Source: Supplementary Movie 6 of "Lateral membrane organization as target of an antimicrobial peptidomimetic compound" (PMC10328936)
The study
The authors extract lipids from Staphylococcus aureus cells, deposit them as supported membrane patches on mica in PBS buffer, and image them by high-speed atomic force microscopy (HS-AFM) to study how an antimicrobial tripeptide mimic, AMC-109, acts on membranes. Other membrane-active agents are tested for comparison. There are no living cells in the movie.

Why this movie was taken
It is a comparison with the disinfectant benzalkonium chloride (BAK), added at 5 µg/ml to the liquid during imaging. Single panel, no fluorescence: colour codes height, from 0 nm (black) to 8 nm (near white). Mica is the dark brown to black background, the membrane is dark gold, and thicker lateral lipid domains within it are lighter yellow. Scale bar 100 nm. The printed clock runs from -6.0 s to 38.5 s, about 0.5 s per frame; the membrane is untreated at the start, and time zero is presumably the BAK addition (not stated explicitly).

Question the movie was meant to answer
Does BAK change the membrane patch or its lateral domains, and if so, how and when?

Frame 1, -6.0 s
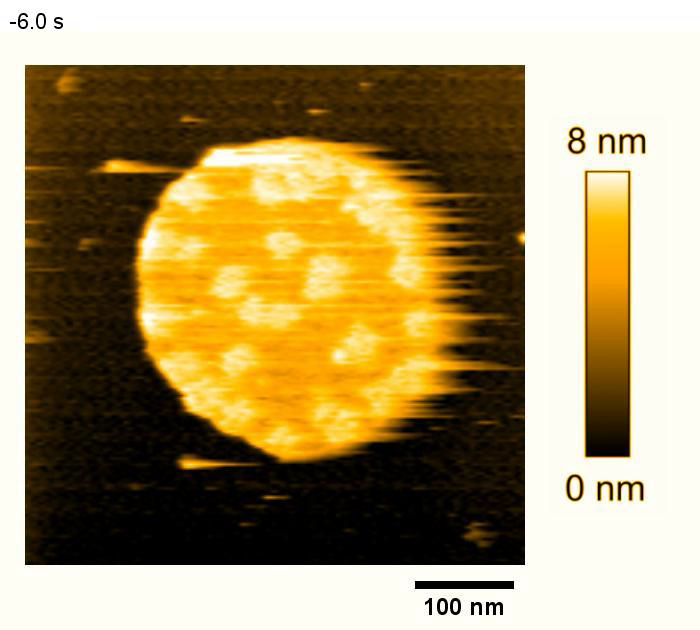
This membrane is a single patch of *S. aureus* lipid held on mica, without proteins, cell wall or metabolism, so any response must come from the lipids themselves. In the living bacterium, these lipids are mainly phosphatidylglycerol, its lysylated form, cardiolipin and diacylglycerol glycolipids (PMC11440642), largely with branched acyl chains, alongside the carotenoid staphyloxanthin. Their net negative charge attracts cationic agents. Lipids that pack together more tightly can separate into thicker domains within a thinner, more fluid phase; in cells, such domains are thought to help organise membrane proteins.

BAK is a cationic surfactant with a quaternary ammonium head and one alkyl chain. It could bind the anionic headgroups and wedge between lipids, so the experiment asks whether it mixes the domains, thins the bilayer or removes lipid from it.

Six seconds before the presumed addition, the patch is intact and phase-separated. It is about 300 nm across, free of visible holes, and stands several nanometres above the mica, as expected for one bilayer. Discrete domains, mostly 30–60 nm wide, rise nearly 2 nm above the surrounding phase, cover a little under half of the patch, and many lie near the rim. The ragged trailing edge probably reflects the tip losing contact as it steps down, rather than lipid leaving. One frame cannot show whether the domains are mobile.

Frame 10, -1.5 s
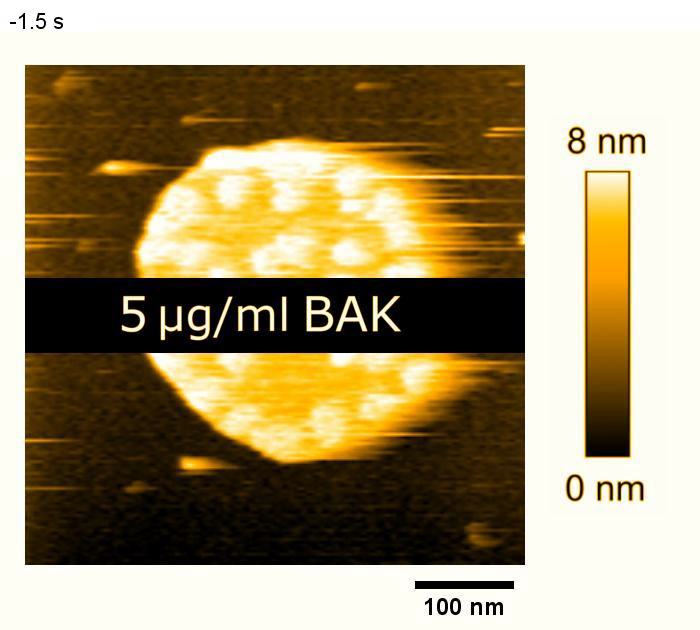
The domains are mobile within a fluid membrane even before any treatment effect is evident. From -6.0 to -2.0 s they shift by tens of nanometres, meeting as elongated clusters and separating again, while the patch keeps its outline. Thermal motion probably drives this, with line tension at the thickness step keeping the domains compact and favouring contact without always completing fusion. Mica probably holds the rim in place while lipids flow inside it. A few small raised spots within the patch stay put as domains come and go around them, perhaps where lipid is pinned to the support or by a bound particle.

The higher readings at -2.0 and -1.5 s are not good evidence of thickening, because the bare mica rises too, suggesting baseline drift. The BAK label appears at -1.5 s, so addition may begin slightly before time zero. Although the label hides the patch centre, the visible membrane remains phase-separated and hole-free. Later domain movement alone therefore cannot be credited to BAK.

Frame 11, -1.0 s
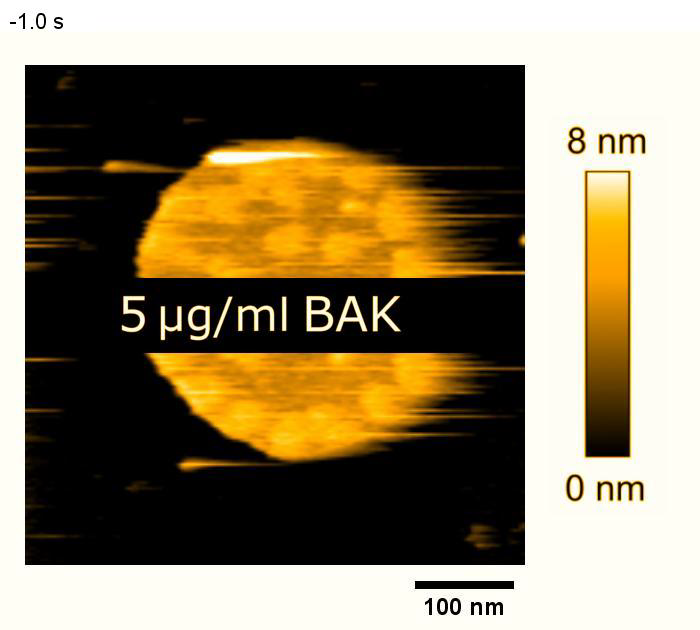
The membrane is still a phase-separated fluid sheet, with no response attributable to BAK. The apparent loss of height across the patch is not thinning, because the mica falls with it to the bottom of the scale. This continues the baseline instability noted earlier, perhaps from liquid being disturbed during addition. With the mica clipped, bilayer thickness cannot be measured here.

Thick domains remain distinct from the thinner phase, so their lipids have not mixed. In the upper half, two rounded domains lie side by side in the interior, while those nearer the upper rim have less separate outlines and may be touching rim-associated thick phase. Within 0.5 s, this fits the lateral motion already seen before treatment. One small raised spot stays put among them, supporting the pinning idea.

The rim keeps its position and no holes are visible outside the label. A narrow, very high strip at the upper rim could be loosely attached lipid or a brief tip disturbance; one frame cannot tell.

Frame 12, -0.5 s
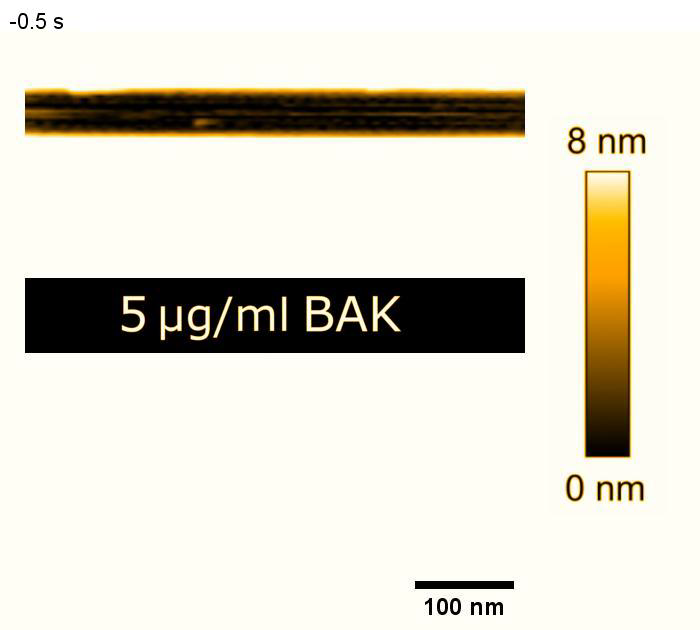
The membrane's state cannot be read at this moment, so nothing here counts as a response to BAK. Nearly the whole field exceeds 8 nm, including areas that were bare mica half a second earlier. A lipid bilayer could not thicken or spread that way, and the edges of the saturated zone run straight along the scan lines across the full width. The tip or cantilever was probably disturbed by liquid being injected. The only strip still in range lies over mica just beyond the patch's upper rim, so it says nothing about the domains or the bilayer.

The disturbance does help with timing: it suggests that BAK enters the bath around now, close to time zero, and that the baseline shifts just before were part of the same handling. BAK must still mix through the buffer and reach the membrane. The useful test is whether the patch returns with the same outline, thickness and separate domains once tracking recovers.

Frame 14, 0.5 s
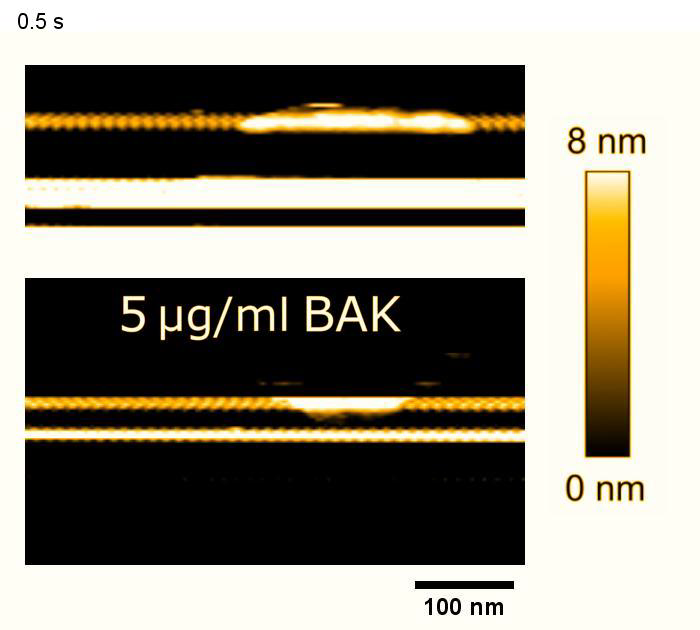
The patch is probably still on the mica, but the state of its lipids cannot yet be read. At 0.0 s almost the whole field was above range. By 0.5 s the readings swing between both ends of the scale in bands that cross patch and mica alike, so the dark bands do not mean BAK has stripped the bilayer away.

Where the baseline briefly comes into range, a broad raised segment and, about 300 nm below it, a narrower tapering one stand above the mica on either side. They are plausibly the upper and lower rims, and their spacing matches the untreated patch, which argues against wholesale dissolution. The upper segment overlaps a strip that read as flat at -0.5 s. A shift of the sample under the tip, or poor tracking, is likelier than lipid spreading.

Domains and bilayer thickness remain unreadable. BAK may already be binding, but nothing here shows it.

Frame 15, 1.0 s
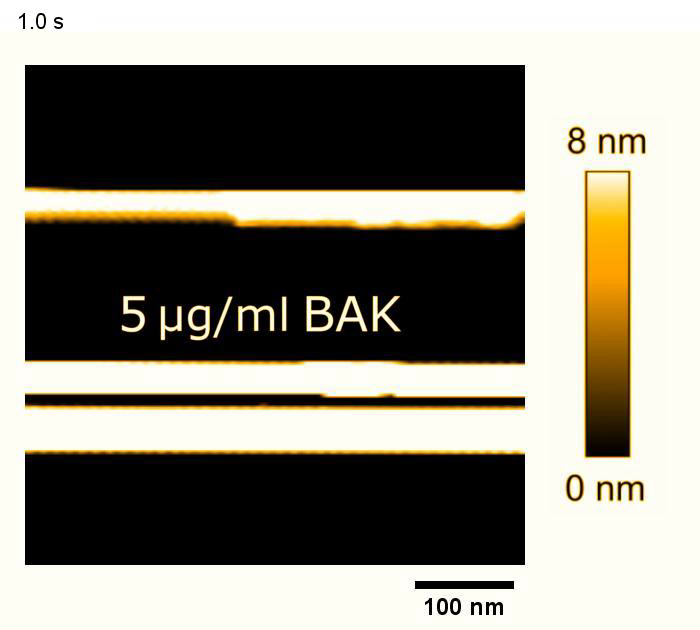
The lipid patch very probably still holds together on the mica one second after time zero, although its internal state remains unreadable. Where the swinging baseline briefly crosses the height range, a raised stretch about 280 nm wide stands above mica at the level of the patch's upper body, close to the untreated width but about 70 nm sideways of where that body lay. Farther down, two steps narrow from roughly 100 to 75 nm, in line laterally with the tapering lower rim suggested at 0.5 s. The sideways offset probably reflects poor tracking or a shift under the tip, since the lower steps do not share it fully. Because separate crossings keep finding a patch-sized step, rapid, wholesale solubilisation of the bilayer by BAK is unlikely.

Finer changes remain possible. BAK may be reaching the anionic headgroups and inserting its alkyl chain, but domain mixing, a sub-nanometre thinning or small holes would all be lost in these clipped bands, which extend over bare mica too and so still reflect the handling disturbance.

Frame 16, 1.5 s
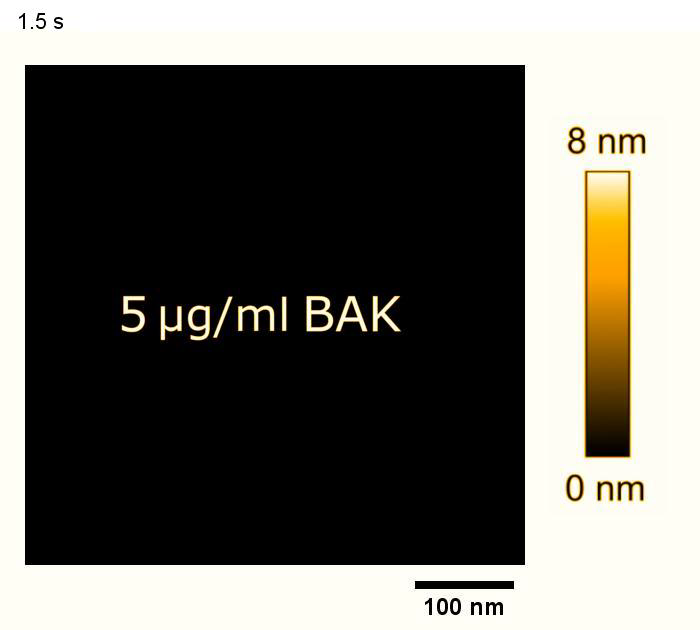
The membrane cannot be read at 1.5 s, and this blank field is not evidence that BAK has removed it. The whole area, mica included, sits at or below 0 nm without a single step. Even complete loss of the bilayer would only expose mica, whose height depends on the same unstable baseline, so the absence of contrast cannot separate a bare support from an intact patch. Most likely the handling disturbance has pushed the baseline out of range or the tip has lost the surface.

Chemistry also argues against instant dissolution. At 5 µg/ml, roughly 14 µM, BAK should be well below the concentration at which it forms micelles, so it probably arrives as single molecules. These would insert into the anionic bilayer first, and could loosen packing or the domain boundaries before any lipid left. Whether that has begun is unknown; the last indication of a patch remains the steps at 1.0 s.

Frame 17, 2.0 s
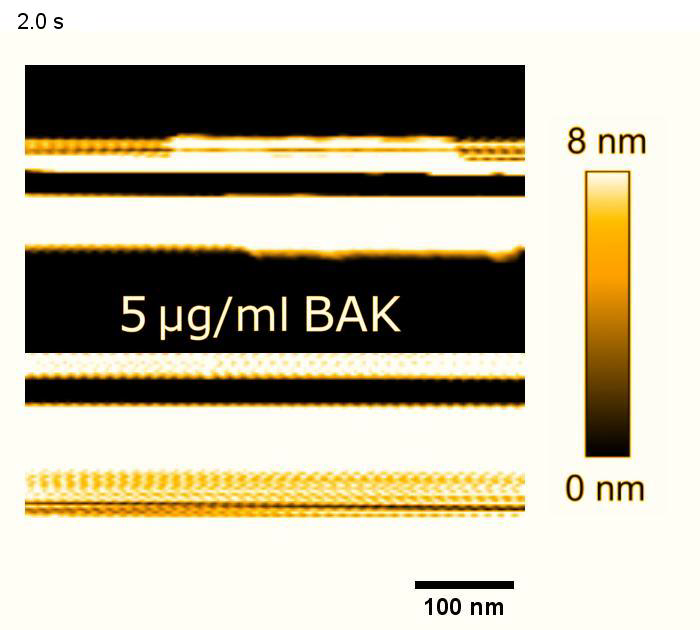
The bilayer very probably remains on the mica 2 s after time zero, so the blank field at 1.5 s was lost tracking rather than lost lipid. As the unstable baseline passes through range, a raised plateau about 290 nm wide reappears with lower ground on both sides, close to the width and position of the untreated upper body. A second crossing some 100 nm farther down gives another raised stretch roughly 270 nm wide, offset sideways by about 70 nm, just as the stretch at 1.0 s was. Both offset readings come where the baseline is falling out of range, so the offset probably belongs to the tracking and is not evidence of lipid spreading.

The tapering lower part shows no clear step, but these crossings are too abrupt to establish lipid loss. The regular ripple, about 10 nm apart and running across the full scan width, is probably tip or feedback oscillation rather than lipid order. BAK may be inserting, but domain mixing, thinning and small holes remain unreadable; only rapid wholesale solubilisation becomes less likely.

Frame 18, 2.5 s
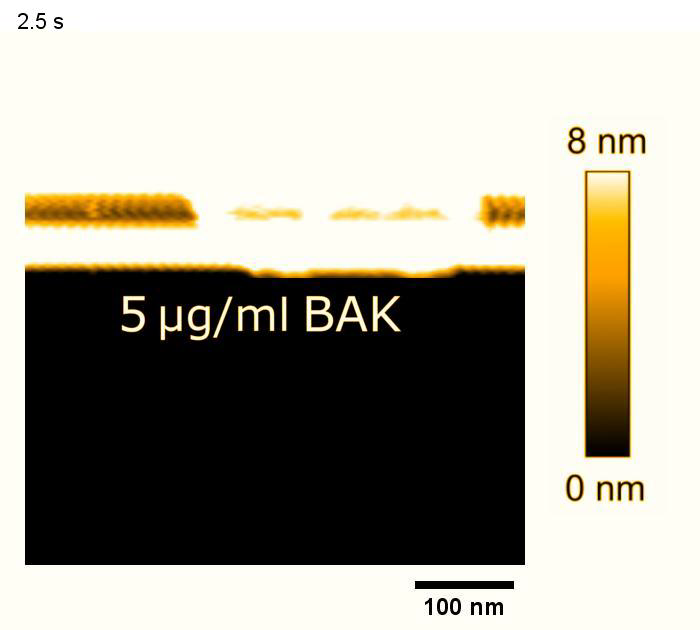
The bilayer is still on the mica at 2.5 s, and its thick and thin phases have probably not mixed. In the upper body, mica on either side brackets a raised stretch about 290 nm wide, matching the untreated patch. Within it, the thinner phase drops just into range in two interrupted strips, while taller lipid stays off scale at both flanks and in a gap about 30 nm wide between them. That spacing resembles the earlier domains, including those near the rim, although feedback overshoot could exaggerate the flanks.

Farther down, a raised stretch about 220 nm wide has two taller segments of roughly 40–55 nm, another plausible pair of domains. The far-sideways step seen at 2.0 s is not repeated, which weakens any idea of lipid spreading. BAK may be inserting, but these clipped glimpses cannot reveal subtle thinning or small holes, and the blank lower half remains unreadable.

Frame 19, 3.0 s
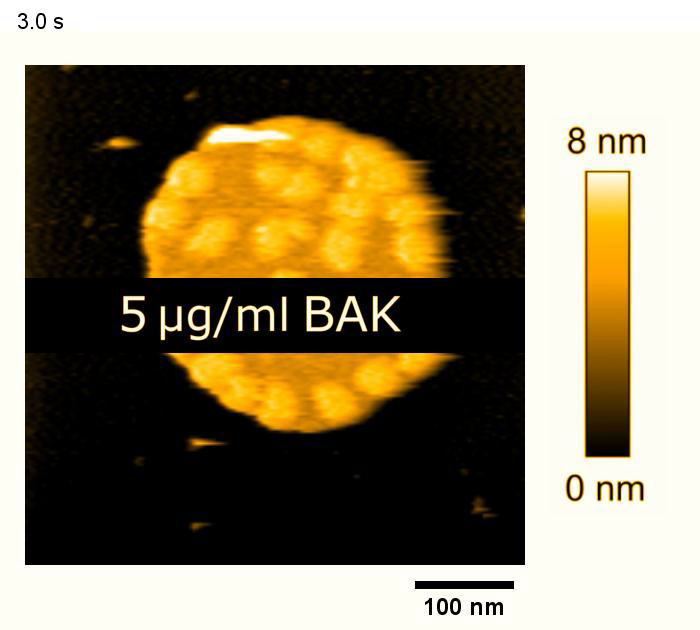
The bilayer has come through the addition intact and still phase-separated, so BAK has neither dissolved it nor mixed its domains by 3.0 s. With tracking restored, a patch about 300 nm wide reappears with a continuous rim and no holes outside the label. It lies a little over 20 nm from its old place, but the particles on the mica have moved by the same amount, so the sample shifted under the tip as suspected at 0.5 s and the lipid did not migrate. The test set at -0.5 s is passed for outline and domains; absolute thickness stays open because the mica is clipped at zero.

Thick domains, mostly 30–50 nm across, still stand a little over 2 nm above the thinner phase, a step that does not depend on the baseline. Many line the rim, and several touch without fully merging, so line tension probably still holds them together. BAK may have inserted, but not enough to erase the packing difference.

The very high strip at the upper rim is back, so it is probably attached lipid or another deposit rather than the brief tip disturbance considered at -1.0 s. Small particles on the mica could be lipid fragments or contaminants; they do not show that BAK released lipid.

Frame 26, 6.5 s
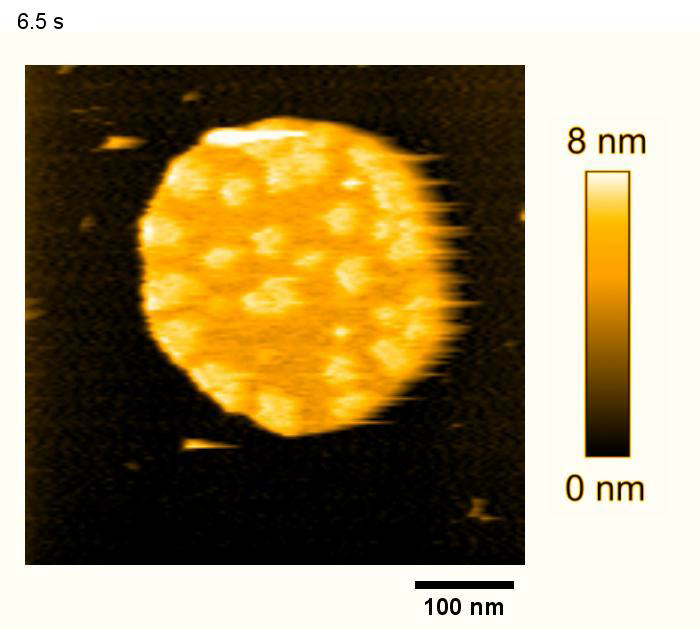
Phase separation survives to 6.5 s with no net loss of the thick phase. Around 3–4 s the domains are mostly rounded and 35–50 nm across, and some gather into a broad cluster along one flank. By 5–6.5 s several interior domains are only 20–35 nm wide with more ragged edges, but others broaden or crowd near the rim, so the thick phase still covers about 45% of the patch, as it did before treatment. This looks like lipid being redistributed among mobile domains in a fluid bilayer rather than BAK dissolving them.

The step between the phases also stays a little over 2 nm. If BAK is already inserting, it has not changed how much lipid packs into the thick phase or how far the two phases differ in height. Domains shift and split between frames, so the size of any one domain is a poor guide.

The bilayer itself holds: the patch keeps its outline, and its newly exposed centre has no holes. With most mica only slightly above zero, the thin phase stands roughly 4–5 nm high, plausible for a full bilayer. One raised spot stays fixed while domains move around it, further supporting pinning.

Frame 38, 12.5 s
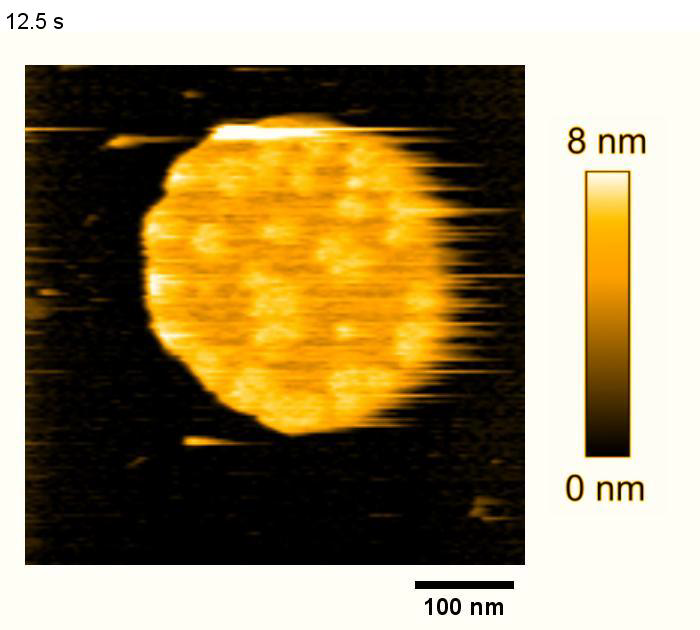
The thick domains persist and keep rearranging, so BAK has not progressively mixed the two lipid phases. Through this interval the thick phase covers roughly 40–45% of the patch, much as before treatment, and at 8.5–9.5 s many domains are rounded and about 35–50 nm wide.

Near the patch centre, two neighbouring domains come together into one broad domain around 10.5 s, then appear as separate lobes a second later. Such reversible contact resembles the pre-treatment behaviour and suggests that line tension still keeps domains compact in a fluid bilayer. Two raised spots remain fixed throughout, as expected for pinned material.

At 12.5 s domain edges look softer, but stronger scan-line streaks also cross the mica, so this is weak evidence of mixing. A shallow notch of roughly 10 nm in the upper rim could be local lipid loss or poor tracking. Otherwise the outline holds, without visible holes. BAK may be inserted, but without measurable disruption.

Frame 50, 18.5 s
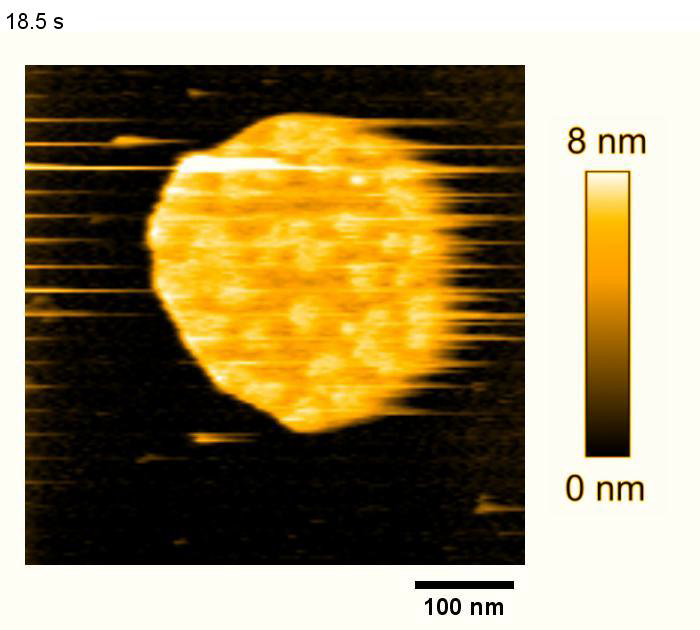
The bilayer's edge is now reshaping, the clearest change since BAK was added. The lower flank on the sharply tracked side bends inward from about 14.5 s and by 18.5 s lies roughly 15–20 nm inside its former line. Between 16.5 and 18.0 s the upper shoulder beside the very high deposit also retreats, by 20–30 nm, and the deposit moves with it, so it is probably edge-attached material. The raised spots within the patch shift only a few nanometres, so drift cannot explain this. The earlier idea that mica holds the rim in place is therefore too strong.

The shoulder on the opposite side moves outward by up to 10 nm meanwhile, so lipid has at least partly flowed within the patch rather than left it; the ragged trailing edge prevents a full balance. An untreated patch in a companion movie of this study reshapes its edge by about 25 nm within 10 s, so BAK is not needed to explain it.

Domains are still about 35 nm and distinct at 15.5 s, but smaller, softer and more crowded by 16.5–18.5 s. The thick phase still covers about half of the patch, so no lipid has visibly mixed away, and streaking blurs the last frame. No holes appear.

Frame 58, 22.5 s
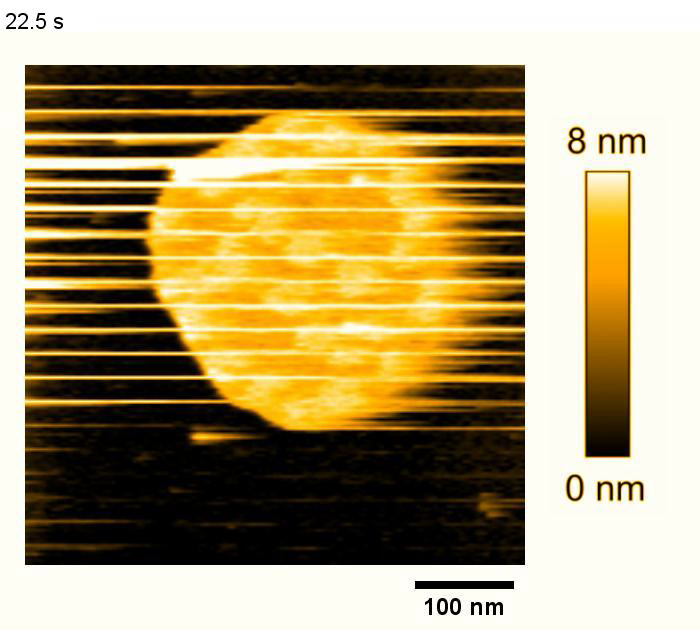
The reshaping of the bilayer edge has stalled, which argues against BAK steadily extracting lipid. The lower flank, which had flattened by 18.5 s, keeps nearly the same line through 22.5 s, and the retracted upper shoulder and its very high deposit stay near their new places. The earlier retreat was therefore probably a limited relaxation to a new edge position, although a brief loss of lipid cannot be excluded.

The thick domains are small and crowded at 18.5–19 s, but from 20.5 to 22 s many are again distinct, roughly 30–40 nm across and separated by clear thin phase. Domain size thus seems to fluctuate in a bilayer that stays phase-separated, with no lasting sign that BAK is lowering line tension. Two raised spots hold still as the domains rearrange around them.

At 22.5 s the domains look broader and softer, but regular scan-line streaks cross mica and membrane alike, so merging cannot be judged. No holes appear. BAK may be inserted, but apparently below what is needed to disrupt this membrane.

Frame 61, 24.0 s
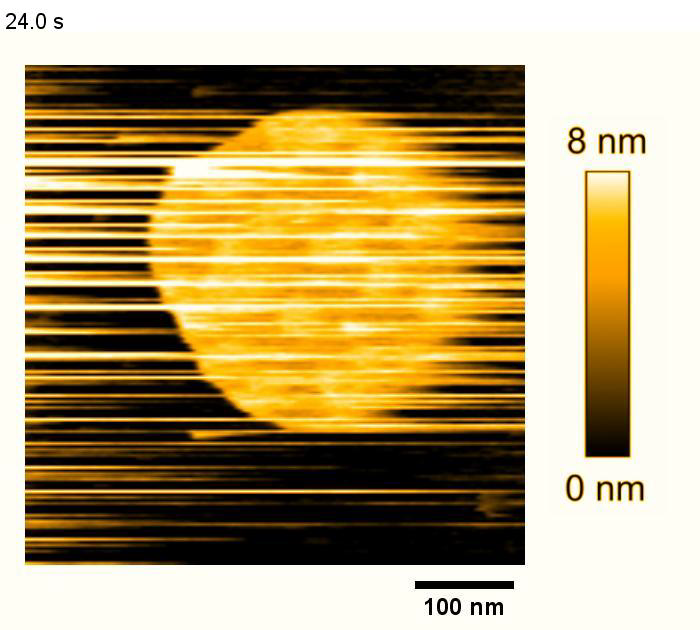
The bilayer holds through 24.0 s, with no sign that BAK is dissolving it or pulling lipid steadily from its edge. The flattened lower flank stays within a few nanometres of its 22.5 s line, and only a small kink near the lowest rim smooths out, as edge tension would favour. The high deposit remains at the same rim position, and two raised spots inside the patch stay fixed.

Thick domains are still recognisable at 23.0 s but become fainter and less sharply bounded by 23.5–24.0 s. This could mean that BAK is softening their boundaries or mixing some of their lipid into the thin phase. However, scan-line streaks several nanometres high now cross mica and membrane alike, enough to hide a step of about 2 nm, and the domains have looked soft and then distinct again before. Mixing is therefore possible but not shown; clear frames with the domains still faint would support it. No hole is visible, though very small ones could be missed.

